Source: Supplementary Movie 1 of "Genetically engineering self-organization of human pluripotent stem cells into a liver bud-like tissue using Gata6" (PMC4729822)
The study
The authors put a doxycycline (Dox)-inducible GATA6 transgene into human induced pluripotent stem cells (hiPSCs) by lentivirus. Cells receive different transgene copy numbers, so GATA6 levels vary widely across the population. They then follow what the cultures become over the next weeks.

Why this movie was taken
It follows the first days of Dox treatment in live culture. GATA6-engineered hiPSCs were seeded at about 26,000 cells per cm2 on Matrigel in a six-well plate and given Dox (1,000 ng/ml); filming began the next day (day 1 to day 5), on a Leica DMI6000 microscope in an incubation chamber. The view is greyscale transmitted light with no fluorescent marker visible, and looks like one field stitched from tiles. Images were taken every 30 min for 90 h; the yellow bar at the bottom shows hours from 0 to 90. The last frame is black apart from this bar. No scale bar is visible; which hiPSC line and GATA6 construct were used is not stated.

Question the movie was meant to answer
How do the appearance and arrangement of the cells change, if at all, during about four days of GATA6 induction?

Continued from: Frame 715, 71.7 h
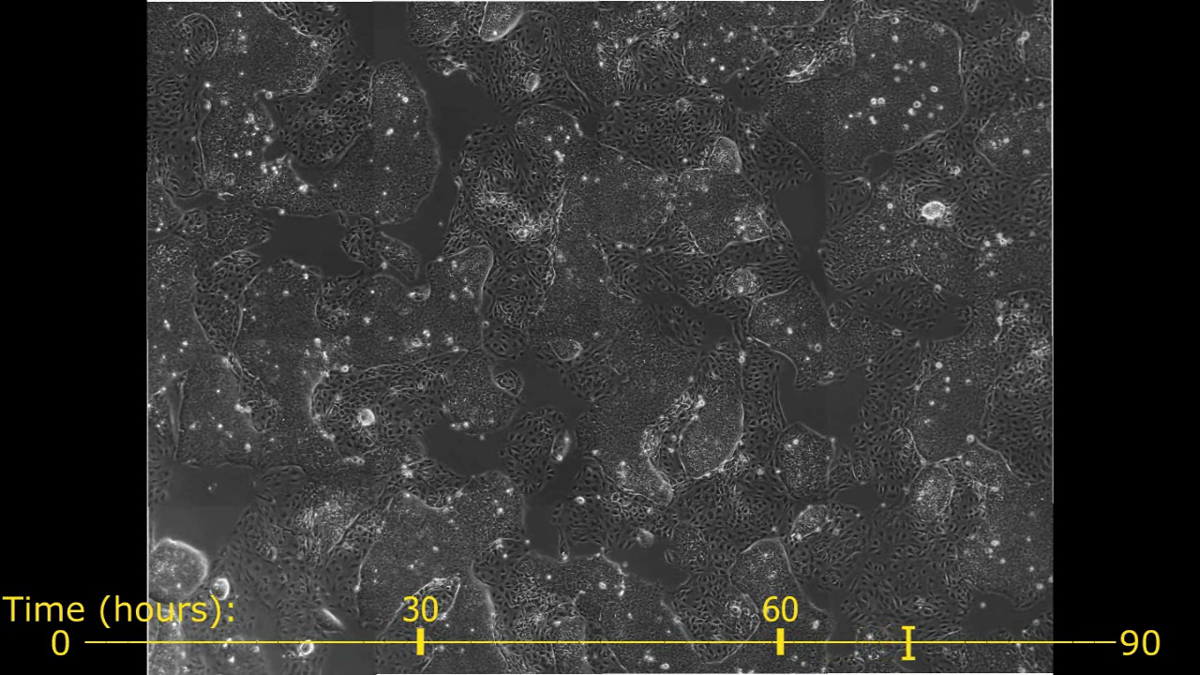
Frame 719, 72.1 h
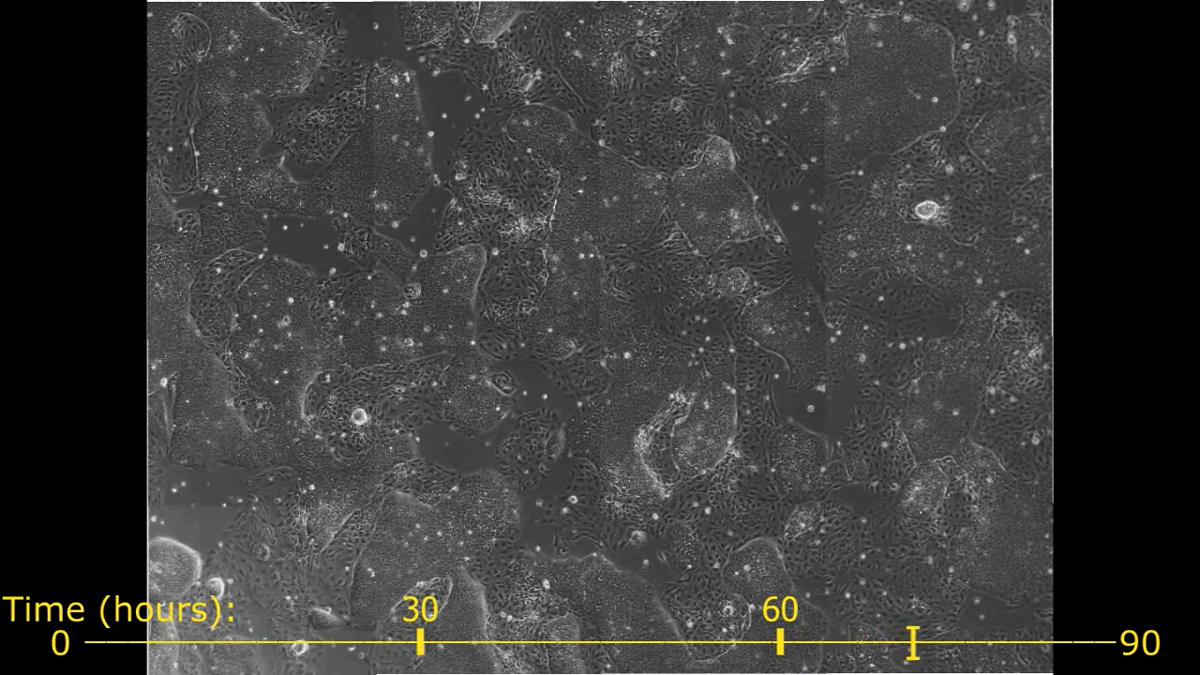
The culture has been disturbed a third time, about 21 h after the last. Between 71.7 and 72.1 h, the bright bodies clustered on the compact sheets were dislodged. The large upper-right sheet is almost clear of its group, while single bodies now lie scattered across the field, even over bare matrix. Their total hardly fell, so a jolt to the plate or stirring of the medium fits better than a medium change that carries them away. Those cells were therefore resting loosely on the epithelium, probably dead or extruded, and were resuspended and resettled. The large bright clumps stayed put.

The adherent tissue came through almost unchanged. The whole field shifted sideways slightly, and once that is allowed for, the free edge of the upright compact island at upper left lies within a few micrometres or so of its former place: its rounded bulge became straighter and ended in a sharper corner, but the bare gap beside it did not widen clearly. A small local change in edge tension could do this. Compact–flat seams survive across the field, so junctions and matrix anchorage withstand the disturbance.

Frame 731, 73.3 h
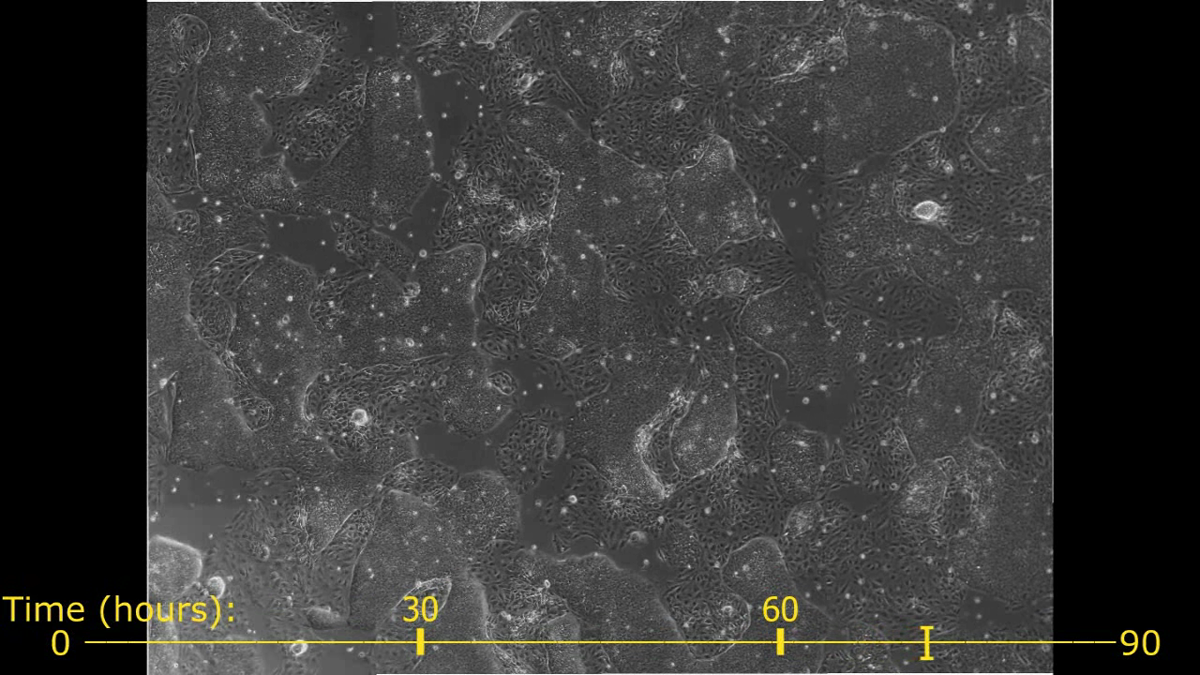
The culture has settled after the disturbance, with almost no movement of whole islands. Compact sheets and flat domains keep the same positions and outlines for the full hour, and the upright compact island at upper left keeps the straighter free edge and corner it showed at 72.1 h. That steadiness fits a tissue held by firm matrix anchorage and cell–cell junctions, although an hour is too short to show slow spreading.

Compact–flat borders remain as traceable as at 72.1 h. In the lower left, flat cells still form strips and pockets wedged between compact sheets, and the curved seam of the left island stays sharp. Nothing here is evidence of new sorting.

Most scattered bright bodies keep their positions for the hour, so they have resettled, but this does not show whether they are alive.

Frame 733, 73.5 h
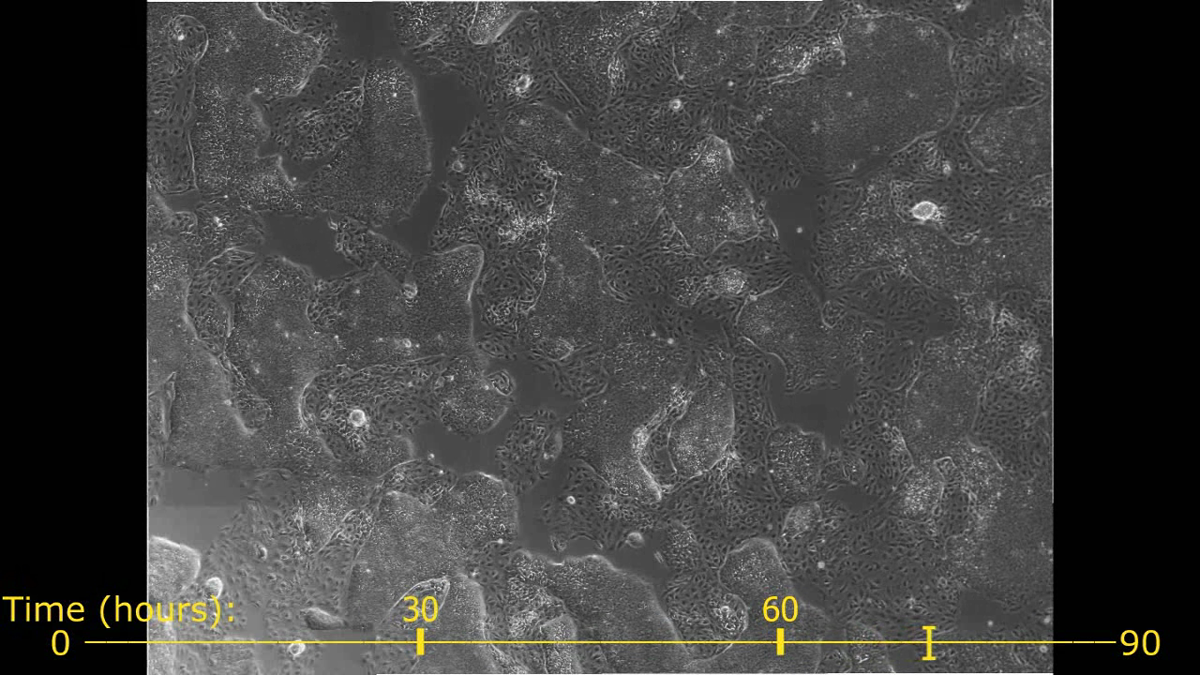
The culture has lost its loosely held cells again, this time by real removal. Between 73.3 and 73.5 h, more than half of the small bright bodies that had resettled after 72.1 h vanished together from compact sheets, flat domains and bare matrix. Death, engulfment or attachment would not clear the whole field at once, so a medium exchange is the likely cause, about 23 h after the last one and in keeping with roughly daily feeding. Unlike the disturbance at 72.1 h, which only redistributed these bodies, this one carried them away. Their easy loss shows that they were not firmly attached, and most were probably dead or extruded cells.

The adherent tissue hardly moved. Large bright-rimmed clumps stayed anchored, and the curved seam around the flat cells in the left island is intact. Both epithelia therefore remain firmly attached, and their borders do not depend on surface debris. The slightly crisper grain of some compact sheets and the crisper outlines of flat cells probably reflect focus and clearer medium, so they are not evidence of differentiation.

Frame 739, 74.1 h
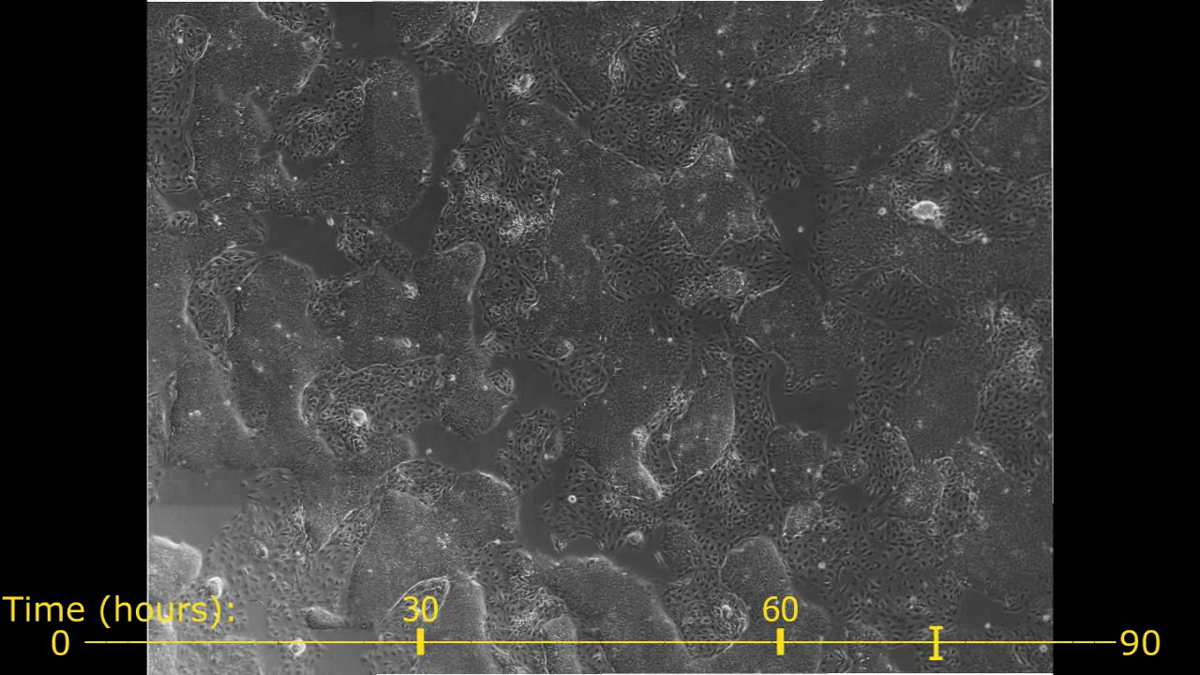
The compact cells have smoothed their upper surface after the medium exchange, while the tissue layout stays put. The coarse, bright grain on the compact sheets faded between two successive half-hourly images, from 73.5 to 74.1 h. It fell by about a third in the small round island below the bare gap at right and more weakly in a large sheet at upper left, while flat cells elsewhere kept their outlines and contrast. Focus drift alone would be expected to soften both cell types, so it fits poorly. The small island was already grainy before the exchange, so the grain was not created by it. What changed is its loss: cooling, shear or a change in osmolarity could have altered cell volume or cortical tension so that bulging apical surfaces flattened. Medium or focus settling could still contribute.

Margins, bare gaps and compact–flat seams barely moved, so the change is in cell surface shape rather than migration or sorting. A few bright bodies reappeared by 74.1 h, including some on that same island. They are either newly shed or rounded cells, or floating ones settling back.

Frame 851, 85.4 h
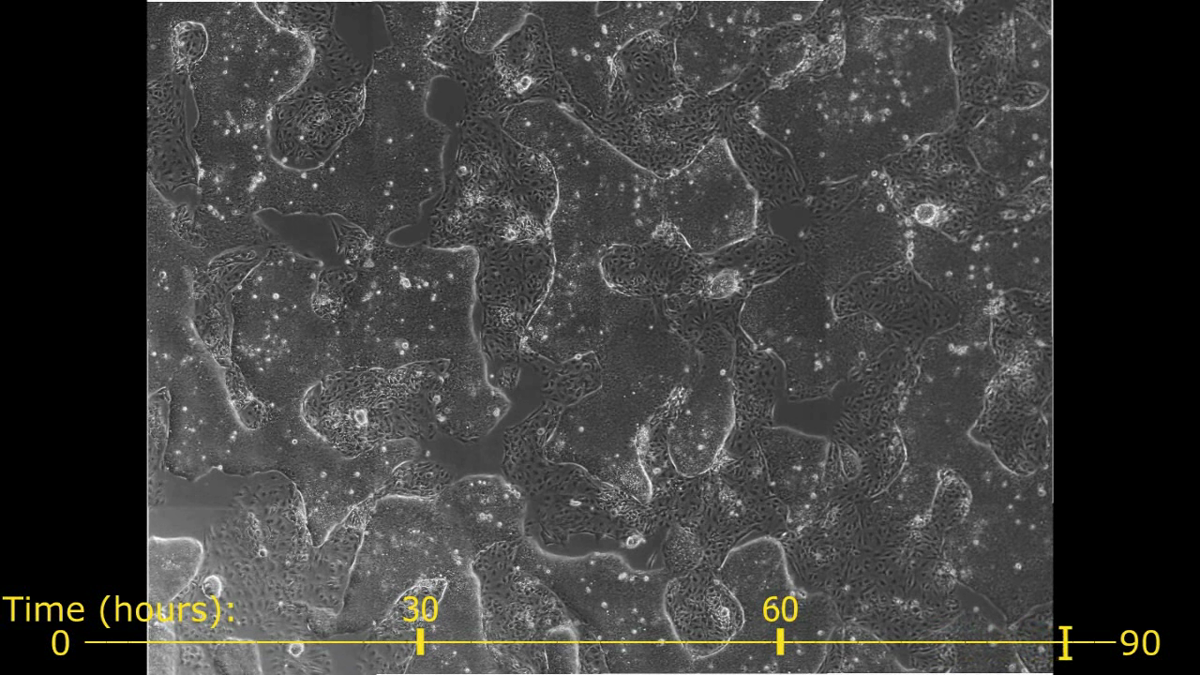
The compact and flat cells are sorting into cleaner territories: their shared borders are smoothing as flat cells fill the remaining matrix. By about 80 h a bright, continuous seam had formed beside the upright flat domain at centre, and by 83-85 h the flat pocket to its right had a rounded, sharply outlined end. Rims brighten gradually across the whole field, which could be partly focus or thickening of the sheets, but focus would not round off a border. The change fits actomyosin tension along compact-flat contacts, with like cells cohering. In frog embryos, high tension at contacts between unlike tissues, produced by Eph-ephrin repulsion, separates them better than differences in adhesion do (PMC5537356). GATA6 dose remains an unseen candidate cause here.

Flat cells advance as loose groups, linking around the central gap, which lost over 40% of its area; bare matrix as a whole roughly halved. The flat domain below it has nearly reached the compact edge opposite. Migration and division probably both contribute.

Bright bodies returned from about 76 h, again mainly on compact sheets, consistent with renewed extrusion. Taut borders now persist even where compact sheets touch flat cells, so contact with flat cells does not abolish margin tension, as I implied at 71.7 h.

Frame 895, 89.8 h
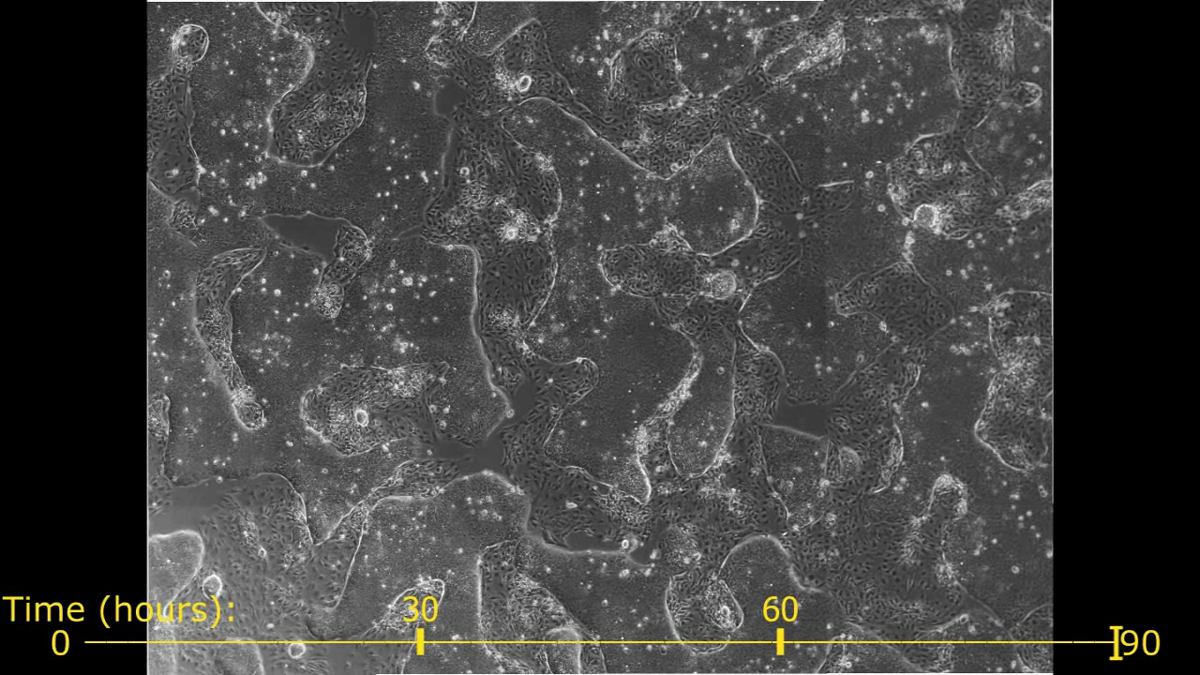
The flat cells are closing in on the remaining bare matrix, while the compact sheets mostly hold their taut edges. The round gap at upper right shrank steadily as flat cells advanced around it, and was almost sealed by about 88-89 h. The larger gap below it lost roughly half its area, mainly as flat cells moved in from one side, while the bright compact edge barely advanced. Closure within a few hours fits lamellipodial migration better than division alone, and suggests that the flat cells are now the more motile population. Bare matrix as a whole halved in these four hours, but several patches remain, including one bordered by compact sheet at upper left that hardly closed.

Sorting also continues. The crescent of flat cells at left and the small pocket beside it became rounder and more continuously outlined, and the flat strip beside the central compact oval drew into a bright, probably thickened ridge. Cohesion among like cells plus border tension would explain this.

After 90 h, near confluence has not mixed the two populations. Differing GATA6 dose remains a plausible cause, but cell identity cannot be read without markers. Bright bodies persist, so shedding probably continues.

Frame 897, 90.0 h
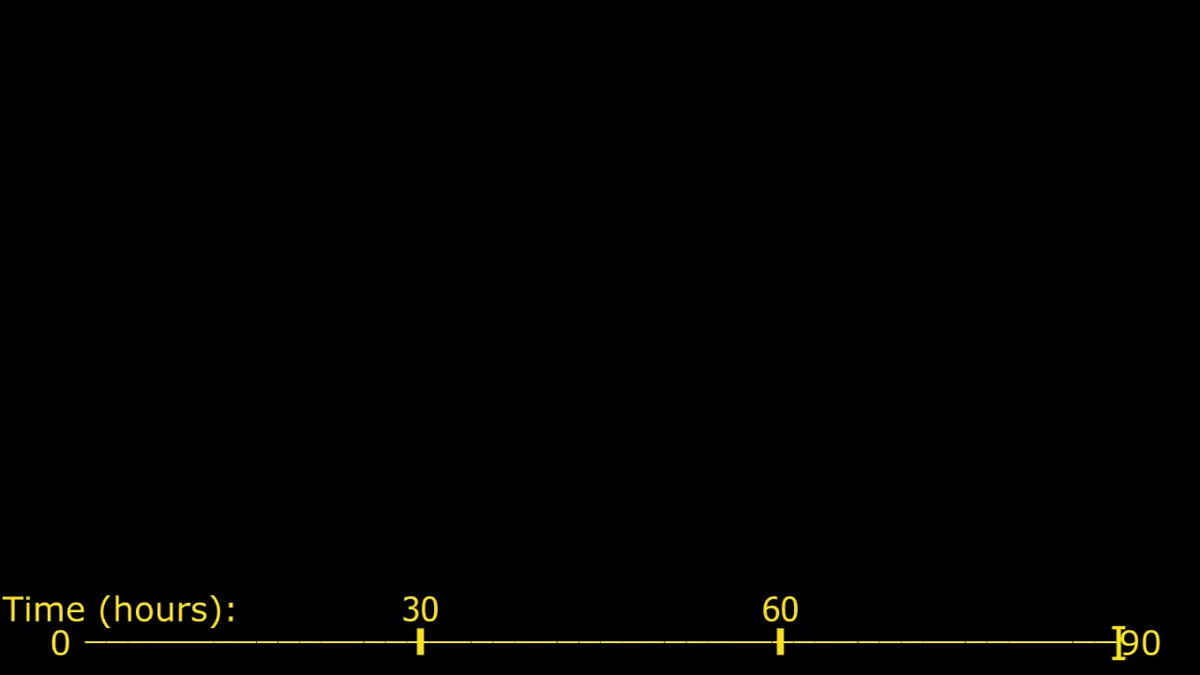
The cells cannot be followed over this last step, because the image record ends and the frame is blank; it says nothing about death, detachment or any other response.

The last visible state, at 89.8 h, is therefore the movie's endpoint: scattered islands have become a nearly continuous epithelium in which finely packed compact sheets and flat, separately outlined cells share long, smooth borders. A few bare patches still remained, including at the lower left, at the centre and beside the compact edge at right.

Over about four days of Dox, the cells joined readily but mixed little, which fits like-with-like cohesion and tension along shared borders. Differing GATA6 dose could produce this, with higher-dose cells moving toward endoderm as in other work, but the movie cannot show which cells those are. Without markers or an uninduced control, the pattern is consistent with GATA6-driven sorting and does not prove it.

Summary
Dox turns on GATA6 at cell-to-cell varying levels in hiPSCs, which otherwise grow as cohesive, matrix-anchored epithelium. In other work GATA6 lowers pluripotency genes, raises endoderm genes and changes colony morphology in human ES cells (PMC4495396). At 0 h, about a day into Dox, small separate islands, some compact and some flat, covered roughly a quarter of the matrix. By 11 h they were merging with little gain in area, and by about 23 h clumps had relaxed into sheets covering nearly 40%, revealing finely packed compact domains beside flat domains of larger-looking, separately outlined cells. From 31 to 62 h coverage rose to about 80% and compact sheets fused with one another; concave edges between pointed corners on several of them suggested actomyosin tension against integrin anchors. Spreading, migration and probably division enlarged both populations. Loose bright bodies, probably mostly dead or extruded cells, repeatedly built up and were cleared at about 31, 50 and 73.5 h, probably by medium changes; at 72 h they were only stirred up and resettled. The adherent islands kept their positions and largely their outlines through all of these disturbances. By 85–90 h flat cells had filled much of the remaining matrix and many compact–flat borders had smoothed, leaving a nearly continuous two-territory epithelium with some bare patches.

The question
The arrangement changes greatly: scattered islands (0.0 h) become larger mixed islands (31.7 h), a connected network (62.1 h) and a near-confluent patchwork (73.5 h, and 89.8 h, the last visible state). Two appearances become distinct and stay in separate territories despite prolonged contact; a flat patch in the left island keeps a curved border at 62.1 and 73.5 h. Borders smooth further by 85.4 h. The movie therefore answers clearly how the culture looks and rearranges, but only partly what this means. Without markers, an uninduced control or earlier frames, it cannot show that GATA6 dose causes the separation or identify either cell type. The 90.0 h frame is blank.

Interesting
1. Within half an hour of the medium exchange at about 73.5 h, compact sheets lost much of their coarse surface grain while flat cells looked unchanged. The two epithelia may differ in how their apical surface responds to temperature, flow or osmolarity. Confidence is low, because it was seen clearly once and focus or medium settling could contribute. Test with controlled exchanges, membrane labels imaged in three dimensions, and myosin reporters with a ROCK inhibitor.

2. Bright bodies accumulated mainly on compact sheets, and faster after each clearing: the net rate rose roughly threefold between the first and last interval, more than the covered area did. Dense epithelium may extrude more cells, or GATA6-related competition may kill some. Confidence is moderate that they are shed cells and low on cause, since some could be mitotic. Test with live caspase and mitosis reporters, a GATA6 reporter, no-Dox controls and varied seeding density.

3. Late in the movie, flat cells advanced into gaps while the compact edge beside the gap at right barely moved, and flat cells formed bright, probably thickened ridges at some borders. They may be more motile, with border tension or repulsion blocking mixing; in frog embryos Eph–ephrin repulsion raises tension at tissue borders enough to keep them apart (PMC5537356). Confidence is moderate for the behaviour and low for mechanism. Test by tracking labelled nuclei alongside GATA6, cutting borders by laser, imaging ridges in three dimensions, and perturbing cadherins or Eph–ephrin signalling.

